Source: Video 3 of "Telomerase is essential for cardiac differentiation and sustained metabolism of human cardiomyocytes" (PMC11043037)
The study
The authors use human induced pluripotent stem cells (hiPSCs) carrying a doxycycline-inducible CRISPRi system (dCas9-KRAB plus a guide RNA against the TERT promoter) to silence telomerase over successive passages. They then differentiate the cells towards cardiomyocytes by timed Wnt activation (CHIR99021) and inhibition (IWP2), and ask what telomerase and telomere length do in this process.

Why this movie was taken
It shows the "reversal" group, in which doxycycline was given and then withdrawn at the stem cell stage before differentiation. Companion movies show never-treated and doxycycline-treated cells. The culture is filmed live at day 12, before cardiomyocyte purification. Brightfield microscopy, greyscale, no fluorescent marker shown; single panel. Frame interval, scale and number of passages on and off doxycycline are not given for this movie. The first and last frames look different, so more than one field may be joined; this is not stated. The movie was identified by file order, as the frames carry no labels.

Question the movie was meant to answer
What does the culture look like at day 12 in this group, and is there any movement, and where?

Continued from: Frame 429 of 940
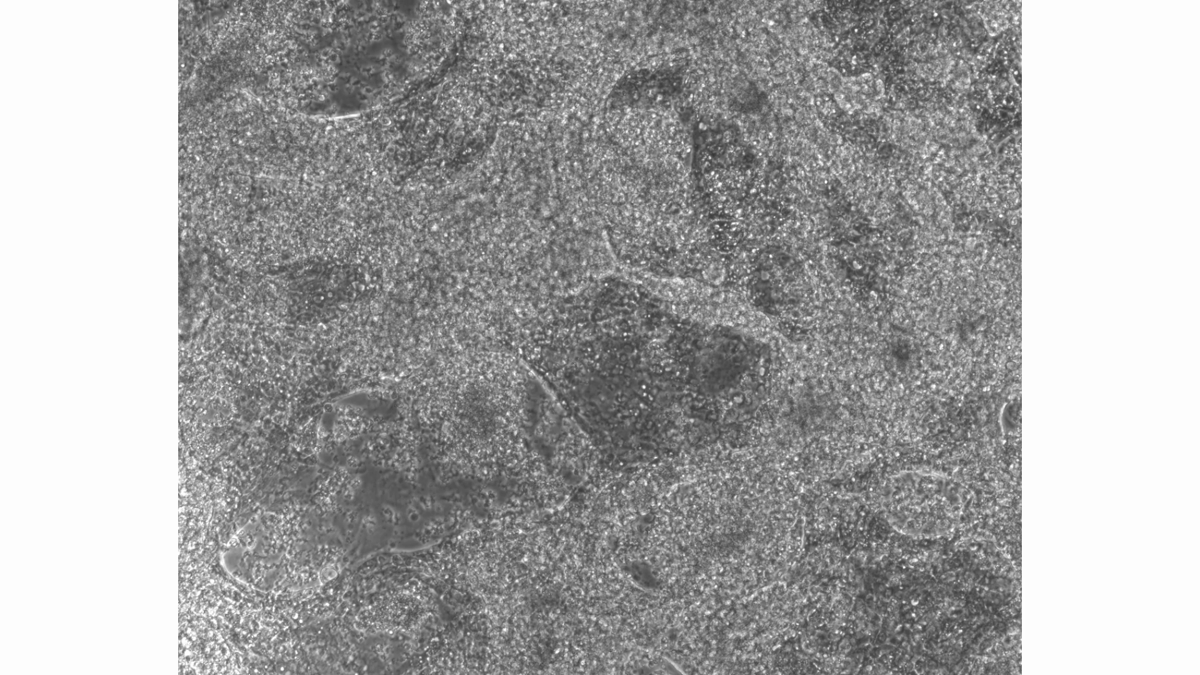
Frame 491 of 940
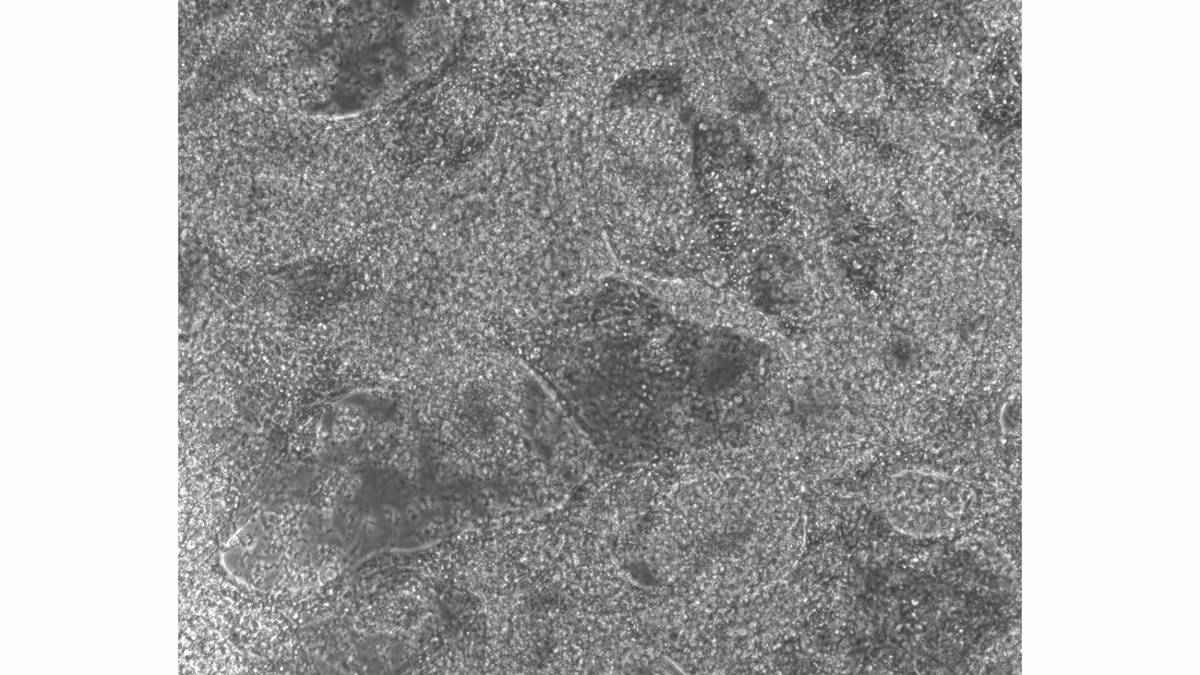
With the dish at rest, the sheet beats on. It swings out and back through two clear cycles, one around frames 453–471 and one around 477–491, after finishing an earlier stroke at the start. The ridge-like band and the tissue near the dark pocket move together by about 0.2% of the field width, and a stretch of thick tissue beyond the angular patch moves slightly more. The floor of the smooth-floored area stays almost still. Spread cells there are thus neither contracting visibly nor pulled much, as expected of flat cells held firmly by the matrix, while the thick tissue around them moves.

Borders also become clearer. The straight edge beside the angular patch joins a curved outline that runs round to the rim of the smooth-floored area, enclosing granular tissue as well as spread cells. This weakens my earlier reading of that edge as cells pulled taut between anchors: it is probably one stretch of a longer layer boundary, perhaps where a sheet overlaps, folds or has lifted. Other rounded outlines are seen nearby, including an oval one surrounding granular tissue, so such boundaries do not always border bare floor. They suggest a patchwork of layers at different heights, but do not reveal which layer is cardiac.

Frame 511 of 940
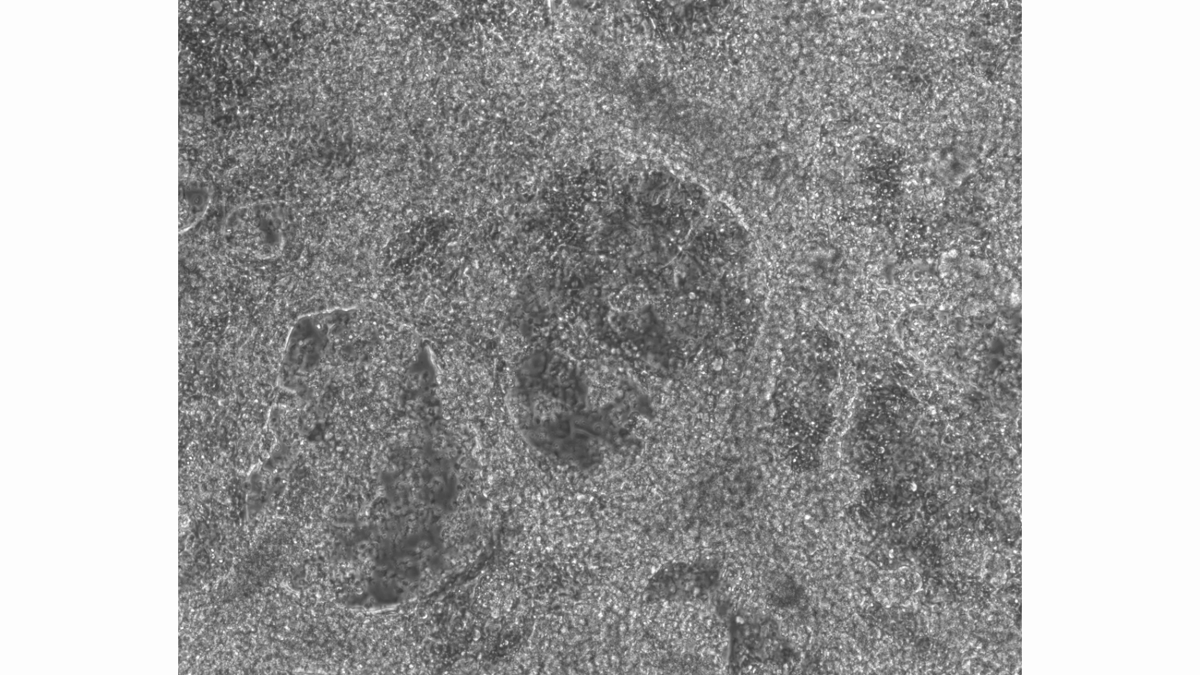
The dish moved again, fast at first and then slowly, carrying the arched dark pocket, the straight-sided patch below it and the teardrop-shaped thin area together. The sheet also moves within itself toward the end of the shift: the straight-sided margin and the thick tissue around the large thin area slide relative to calmer tissue lower down. This small, unequal displacement is probably one half of a beat seen through the dish move. Too few frames pass to watch it reverse. The ridge-like band and angular patch have left view.

The newly seen region includes the largest rounded thin area in this part of the culture. Most of its floor carries granular, mesh-like cell material, and only its lower end has smoother patches, so the layer thins by degrees instead of ending abruptly everywhere. Fine branching strands run inward from its thick, curved rim, perhaps cell processes or matrix fibres still attached to the sheet. The teardrop-shaped area, cut off before, tapers to a sharp point; local tension could draw it out, but uneven growth could too. Which cells are cardiac remains untested.

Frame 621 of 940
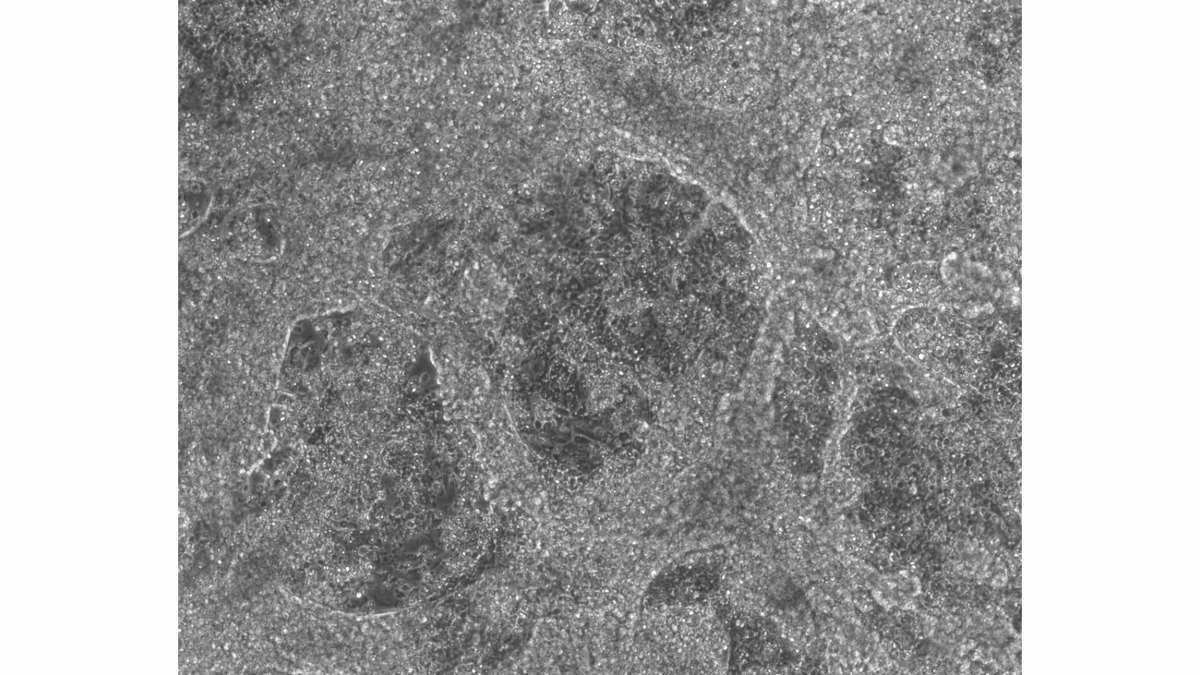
Four beats run through this field, and they move more of the tissue than in the earlier fields: about two thirds of the view shifts by over 0.1% of the field width. Quick phases come near frames 539, 565, 589 and 613, a spacing of about 25 frames. The straight-sided edge and the thick tissue beyond the large rounded area swing furthest, by 0.3–0.4% of the width, and the large area's own meshed floor moves with them by less. Tissue near the lower end of the field is almost still. The floor could be pulled by the thick sheet around it or contain some contracting cells.

The focus first blurs, then settles at a depth where the thin layer resolves, and a fine cellular mesh now covers nearly all of the large area's floor and much of the teardrop's. Attached cells therefore persist across most of these areas, and bare-looking floor shrinks to small pockets at the edges. Along the straight-sided edge, such pockets are separated by thin bridges, perhaps cell processes still holding on. This margin is tugged at every beat, which could help to open or maintain gaps there, though none widens on film.

This corrects my reading of the teardrop as a separate, drawn-out opening: its outline depended partly on focus, and it probably belongs to one larger thin patch shared with the straight-sided area. Curved boundaries also sharpen around granular tissue beyond the large area, again suggesting overlapping or folded layers.

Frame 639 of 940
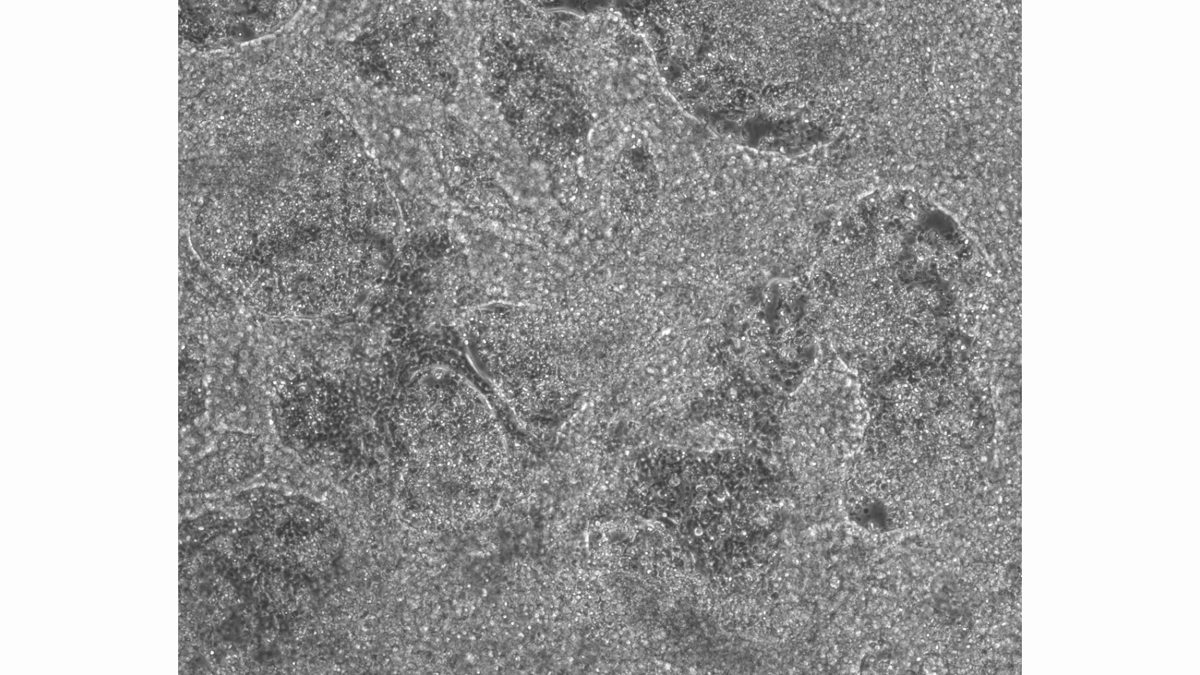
The dish moved in one long slide, fast and then slowing, and the large rounded area left view without changing shape. As the slide slows, the newly seen tissue shows motion of its own: part of the thick sheet near the tongue and the small smooth pocket moves relative to the rest, about 25 frames after the last beat in the previous field. The rhythm therefore probably continues here, although the return stroke is not seen within this interval.

The newly seen tissue is layered in the same way. A thin patch there carries a close mesh of cells with small rounded, ring-like bodies among them, probably rounded or dying cells, so attached cells persist here too. Beside it, a tongue of thicker tissue ends in a beaded edge, as if cells at the margin had rounded up, and a small smooth pocket at its base looks bare. Further across the sheet, a paired, curving line skirts a rounded granular area, which fits a fold or overlap better than a gap. Which cells contract remains unknown.

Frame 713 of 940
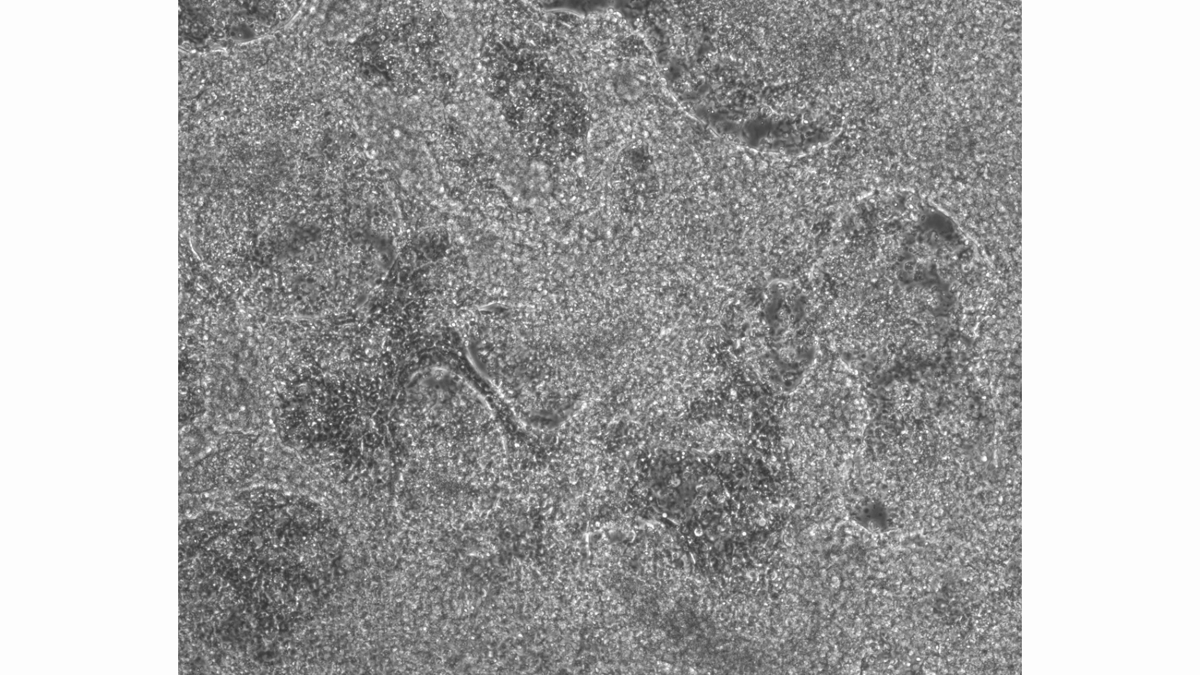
The sheet keeps beating with the dish at rest. It completes a stroke begun as the dish slowed, then starts new ones near frames 663, 687 and 713, again about 25 frames apart. The thick tissue beside the small pocket at the base of the tongue moves most, by nearly 0.4% of the field width, and the tongue itself by about 0.25%, in a somewhat different direction. The paired curving line and the meshed strip beside it hardly move. Contraction is thus concentrated in, or transmitted through, the thick tissue, while the thin strip is not much strained.

Early on, the plane of view moves through the tissue: the pebbly relief of the thick bands and many of their borders fade, while a fine network of cell outlines and short processes sharpens beside the paired line. Flat, connected cells therefore probably occupy the thin strip there at a different height from the rounded surface of the bands. The paired line stays distinct while its neighbours fade, so it probably spans some depth, which fits a fold or steep sheet edge.

The tongue's beaded edge also softens, so that beading was partly a matter of focus and is weaker evidence that marginal cells had rounded up. The moving tongue and its base are the likeliest cardiac tissue in this field, but passive dragging is possible.

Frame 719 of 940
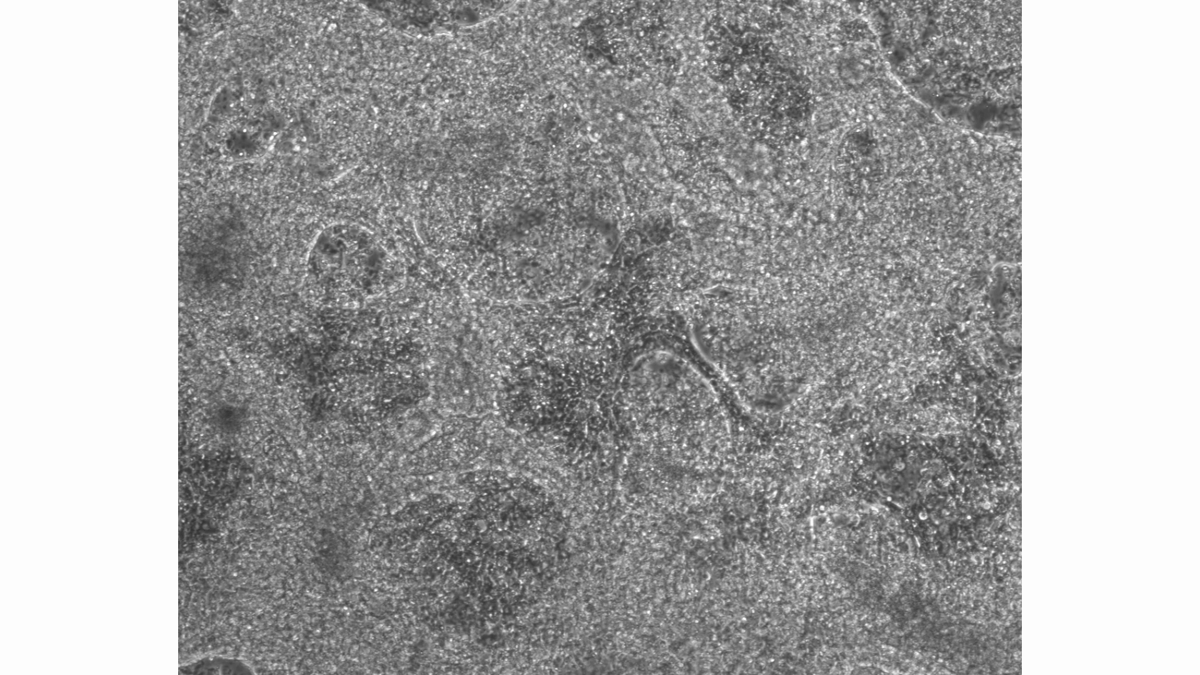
The dish moved again, and this shared shift accounts for nearly all that is seen. The paired curving line, the granular area it skirts and the meshed thin patch beside them all travel the same way by nearly the same distance. A stroke had just begun as the interval opened, but these few frames cover only a quarter of a beat, so they can neither show nor exclude its completion.

The move completes the rounded patch that was cut off before: a fine mesh of cells covers its whole floor beneath a faint arched border. Beyond it, a narrow bridge of thicker tissue separates two more meshed patches, and a small, nearly circular area has a sharp rim and mottled contents. Attached cells thus persist between the thick bands here too, with little bare floor. The circular rim could mark a fold, a lifted layer or a shallow gap. Several soft, dark spots lie in the same region, perhaps pockets or debris out of focus. None of this identifies the cardiac cells.

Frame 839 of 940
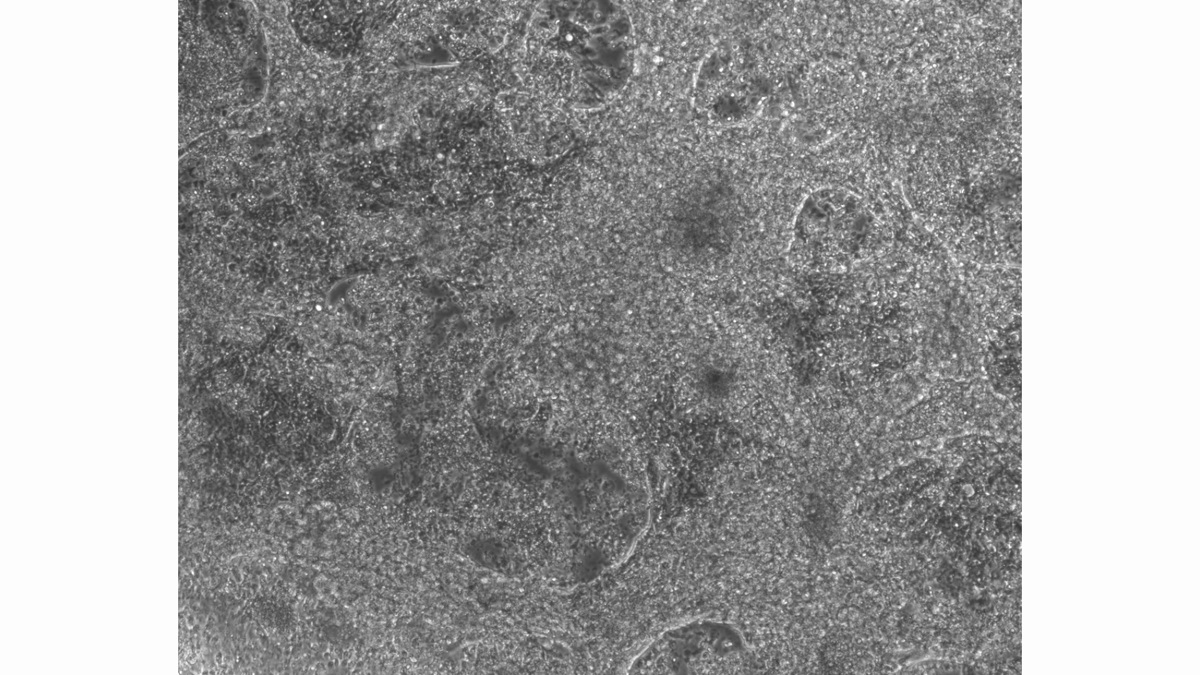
The tissue beats through both rests between two dish moves. Quick phases come near frames 763, 813 and 838, still on the 25-frame rhythm, so neither the move nor the new field resets it. The main site now surrounds the small circular area: thick tissue on opposite sides of it moves inward together and then back, by up to about 0.2–0.25% of the field width. The same convergence is seen after the second move, which ties it to this piece of tissue. The circular area is therefore being squeezed and released, either by contracting cells in or around it or by the sheet on both sides. The paired curving line has left view.

The soft dark spots move with the tissue, so they belong to the culture or dish rather than to the camera; they could be thin spots or out-of-focus debris. The circular area has branching strands and darker pockets inside its rim, which makes a shallow, partly cell-filled gap more likely than a simple fold.

Newly seen tissue includes a broad thin patch bounded by a long curved rim, its granular floor crossed by a smoother band. This patch moves little, while thick tissue beyond the long rim swings clearly. Cells are probably sparse or flat along the band, while a rounded area nearby keeps coarse cell strands between pockets. Thick regions again carry most of the motion.

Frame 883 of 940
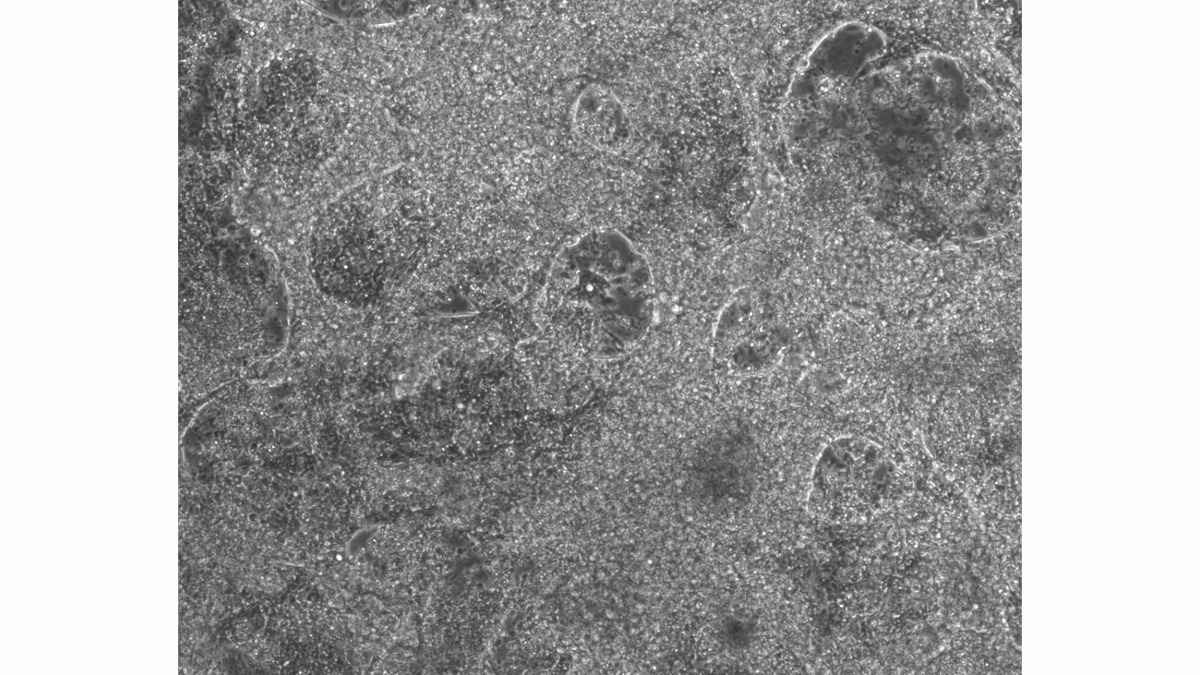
The dish moved again, fast and then slowing, and the sheet beats once more when it comes to rest. Tissue alongside the strand-crossed area swings by about 0.3% of the field width near frame 869 and starts back by frame 883. The large rounded area farther along hardly moves, so the pull is local. The circular area and the soft dark spots travelled with the dish as before, and the broad patch with the long curved rim has left view.

The strand-crossed area is now seen whole: coarse cell strands divide its smooth pockets on one side, while the other grades into granular tissue. Cells probably persist as a partial network there, rather than having retracted cleanly all round. Each beat tugs the tissue at its edge, so the strands may bear a repeated load.

Beyond it, the large rounded area carries meshed cells and ring-like bodies, perhaps rounded or dying cells. A smooth, crescent-like pocket separates its inner layer from part of the outer rim. That layer may have pulled away from the thick sheet, or cells may never have filled the gap; no active retraction is visible. Its stillness during the beat suggests little contraction of its own, or firm attachment.

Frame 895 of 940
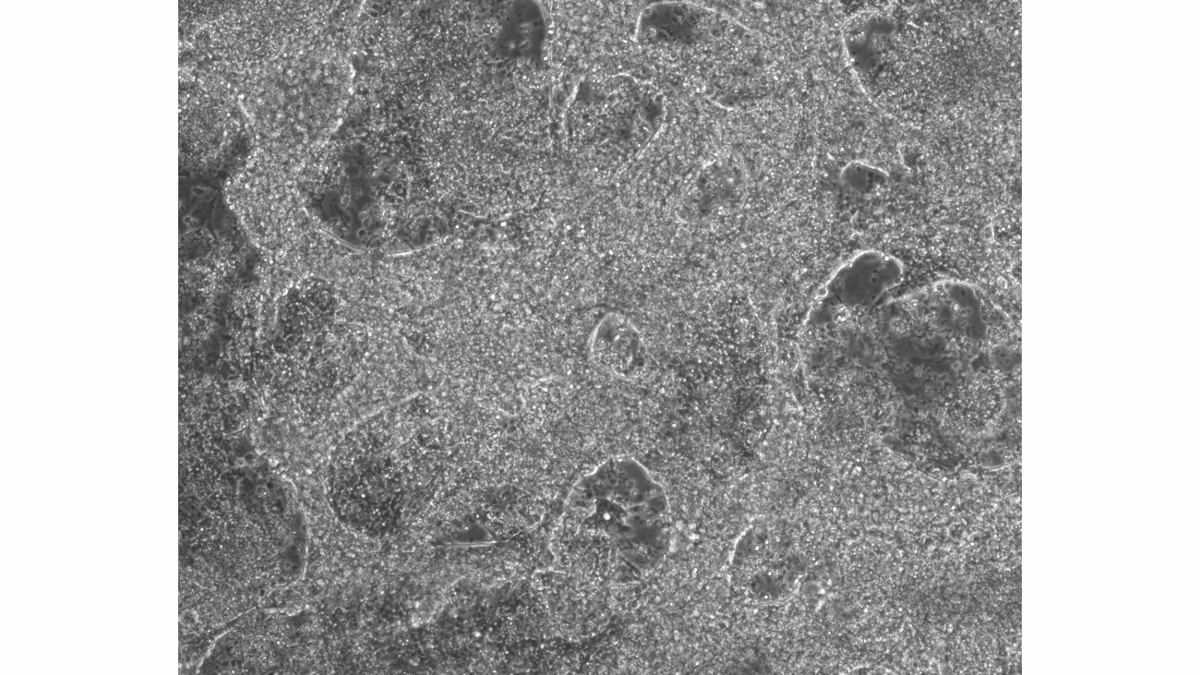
The dish moved again, gaining speed and then slowing, but the sheet also pulls while it travels. In the second half of the move, tissue between the strand-crossed area and the small oval shifts relative to its neighbours, at the site that swung in the previous rest and about one beat period later. The rhythm thus continues under the move. The circular area has left view.

The crescent pocket keeps its width, so the inner cell layer is not visibly peeling from the rim even though tissue nearby is being tugged; whatever opened that gap probably happened earlier. Its floor stays smooth apart from a few small dots, making it one of the barer-looking places in this culture, although very flat cells could be missed.

Newly seen tissue holds more curved rims, some around smooth pockets and others around granular cells. The thin area bounded below by a long arc, cut off before, has fine, straight strands crossing its floor, perhaps stretched cell processes or matrix fibres that still bridge the gap. Which of these structures contain contracting cells remains unresolved.

